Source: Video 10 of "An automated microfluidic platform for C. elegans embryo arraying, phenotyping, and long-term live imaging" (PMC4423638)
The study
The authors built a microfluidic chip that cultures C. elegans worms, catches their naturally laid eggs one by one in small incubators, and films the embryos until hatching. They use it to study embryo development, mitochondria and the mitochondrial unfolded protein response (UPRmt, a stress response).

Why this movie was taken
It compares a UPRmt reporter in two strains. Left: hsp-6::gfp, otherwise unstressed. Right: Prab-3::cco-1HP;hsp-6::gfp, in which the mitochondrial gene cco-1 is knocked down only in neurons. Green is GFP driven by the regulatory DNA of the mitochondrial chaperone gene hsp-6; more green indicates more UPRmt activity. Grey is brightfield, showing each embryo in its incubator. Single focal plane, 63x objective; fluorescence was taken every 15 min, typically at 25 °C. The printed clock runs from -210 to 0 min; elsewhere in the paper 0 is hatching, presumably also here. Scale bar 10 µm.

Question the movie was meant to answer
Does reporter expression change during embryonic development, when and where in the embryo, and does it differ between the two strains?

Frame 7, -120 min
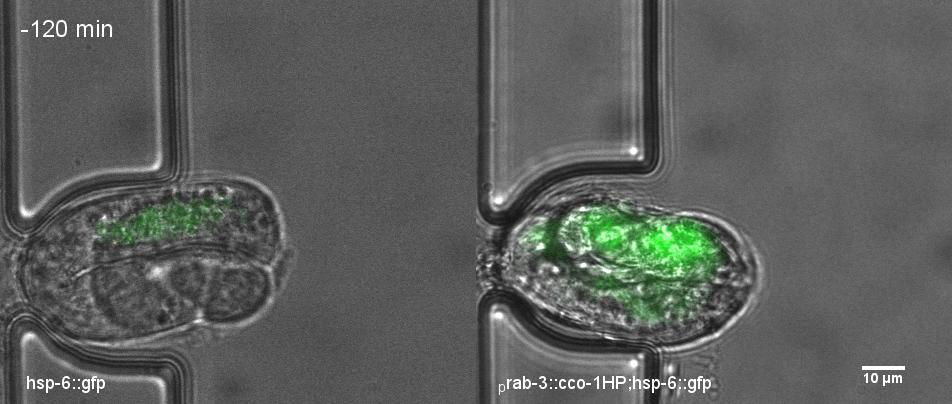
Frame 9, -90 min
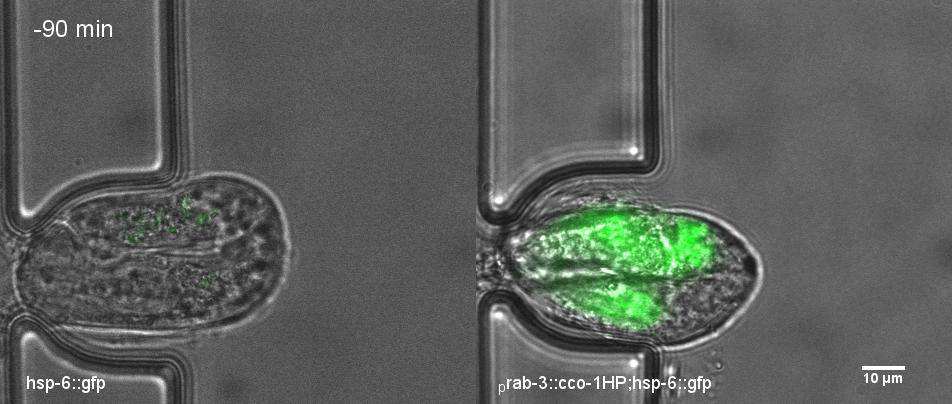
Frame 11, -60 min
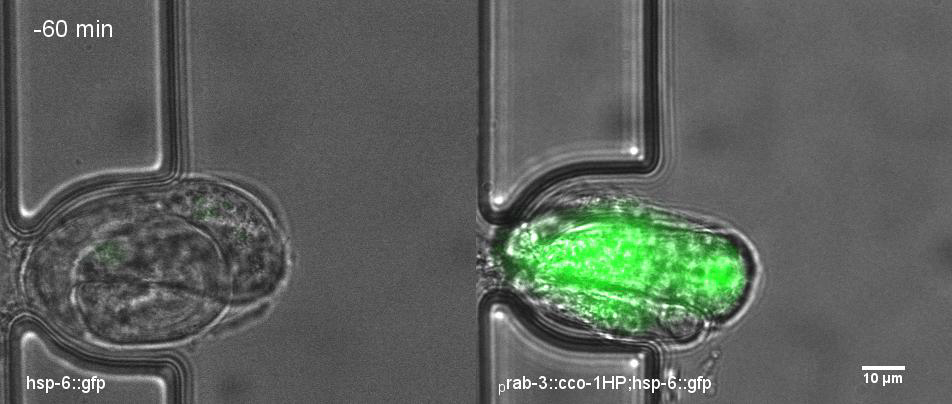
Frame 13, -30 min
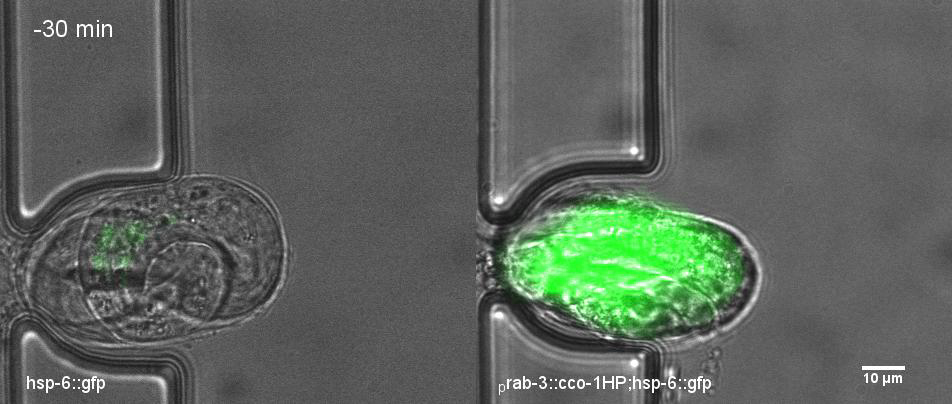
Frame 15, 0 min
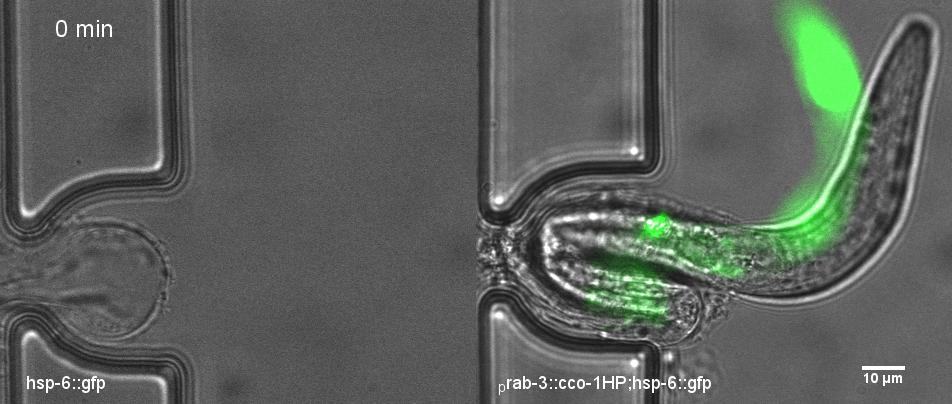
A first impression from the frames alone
Hsp-6 reporter stays roughly level, then climbs steeply in the last two hours before hatching. Frames show GFP over a similar area from -210 to -120, then stronger at -105/-90 and in later steps to -15. By my notes the summed signal rose about fivefold, with part of it at the display limit. The unstressed embryo, imaged on the same schedule, shows no such ramp. If the hairpin acts all along, the delay needs explaining. Guesses: neurons only become able to secrete a stress signal late, the gut only becomes able to respond late, respiratory demand rises near hatching, existing cco-1 must first run down, or delayed GFP maturation simply accumulates. Stacked folds may exaggerate the ramp.

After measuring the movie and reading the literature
Stress reporter climbs late, already plotted by authors
In the one filmed worm embryo whose nerve cells have a mitochondrial gene knocked down, a green stress reporter creeps up slowly and then climbs about six times faster in the last two hours before hatching; the authors already plotted a late rise in 21 such embryos and discussed the delay, and the movie's display probably exaggerates its size.

What could not be tested comes first: there is one knockdown embryo, one focal plane, merged and clipped images, and no measure of promoter timing, neuronal mitochondria or cco-1 protein. The cause of the delay is therefore open.

What is seen is sound. In 1 of 1 knockdown embryo the green signal drifts up slowly to -120 min, then rises about six times faster, ending 5.5-fold above the start. The early phase is not strictly level (upward drift, p = 0.07), and a sharp break fits no better than a smooth acceleration. The control embryo (1 of 1) has no trend, but it is mostly black on this display, so a small rise would be missed. Clipping grows from 2% to 34% of the green area and can only flatten the ramp.

The size is unreliable. It runs from 5 to 12 depending on threshold. The paper's fluorescence panels show diffuse green throughout, yet at -210 min 31% of the knockdown and 99% of the control ellipse carry none here. A cut low end is the likely reason. A fitted constant brings the late points near the published means, but still overshoots them at -60 to -30, so an unusually strong embryo remains possible.

No other movie repeats the genotype (0 of 3 opened). isp-1 embryos raise the same reporter gradually and much earlier, so embryos can express it before the last two hours, though in that mutant stress arises inside the responding cells. The intestinal mitochondrial marker rises at most about 1.5-fold, only in its last 45 min; the muscle marker climbs for over five hours.

The source paper already has the result. Fig. 5f averages 21 knockdown embryos: near 1 from -390, lifting gradually in the last two hours to about 1.95, significant from -30. The text notes that rab-3 is active from early divisions while induction is late, and attributes this to mitochondrial proliferation coinciding with the knockdown. Two things weaken that account: muscle proliferation starts hours before the reporter rises, and the reporter stays flat for about an hour after the authors' own biogenesis mark. Late intestinal biogenesis favours it, but neurons, where they place the signal, were not filmed for mitochondria. GFP accumulation, cco-1 run-down and late signalling all remain possible.

The observation and the puzzle are both in print. A wider tissue spread in this embryo cannot be told from out-of-focus light. Low interest.

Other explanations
Stable GFP with delayed maturation accumulating after a promoter switch-on around -150. For: constant production gives a straight ramp, and flat-then-linear fits. Against: some change in net production is still needed, as Fig. 5f is flat from -390. Test needed: destabilised reporter; not available. About 30%.
Run-down of existing cco-1. For: gives a delay after early hairpin expression. Against: nothing specific; no measurement. About 20%.
Late neuronal secretion or late gut competence. For: green covers nearly the whole ellipse by -45 (0-1% green-free), though out-of-focus light can do that. Against: the authors place signal mainly in head neurons (Fig. 5j); isp-1 embryos express the reporter much earlier, though there the stress is inside the responding cells and development is slow. About 10%.
Fold stacking, focus or twitching. For: single plane, frame-to-frame scatter up to about 40% early, and the intestinal marker's 1.5x late rise might share it. Against: eight time points, and the n = 21 mean. Under 5% as sole cause, but may add to the size.
Saturation or display gain. Against: clipping flattens; the control does not brighten, but the panels may have been scaled separately. Under 5% as sole cause.

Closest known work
PMC4423638 (opened): same strain, reporter, movie and late rise; differs in size (about 2-fold against 5.5-fold on display) and in a more gradual start, significant from -30 min. It also states the delay puzzle. What is left as new: nothing established.
Durieux et al. 2011, cited there as the source of the hairpin strain: a PMC id recalled from memory could not be opened, so not checked.
PMC11192085, PMC10399134 and other hits: title and opening only, not opened; none shown gives an embryonic hsp-6 time course besides PMC4423638.

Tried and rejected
Saturation as cause: works against the ramp. Threshold: direction holds, size does not. Focus loss: mild only. Duplicates: only frames 15-19. Sharp switch: not separable from a smooth curve. Strictly level early phase: weak upward drift. isp-1: 0.48 at -360, 1.84 at -15 relative to -210, nearly linear, on a slower developmental clock.
Correction to my earlier draft: the '99% of the control embryo' came from a box and the '43%' from a union mask. Ellipses drawn on the embryos, checked by eye, give 99% and 31% at -210, and 72-99% for the control over time.
General biogenesis as trigger: weakened by the early muscle rise.

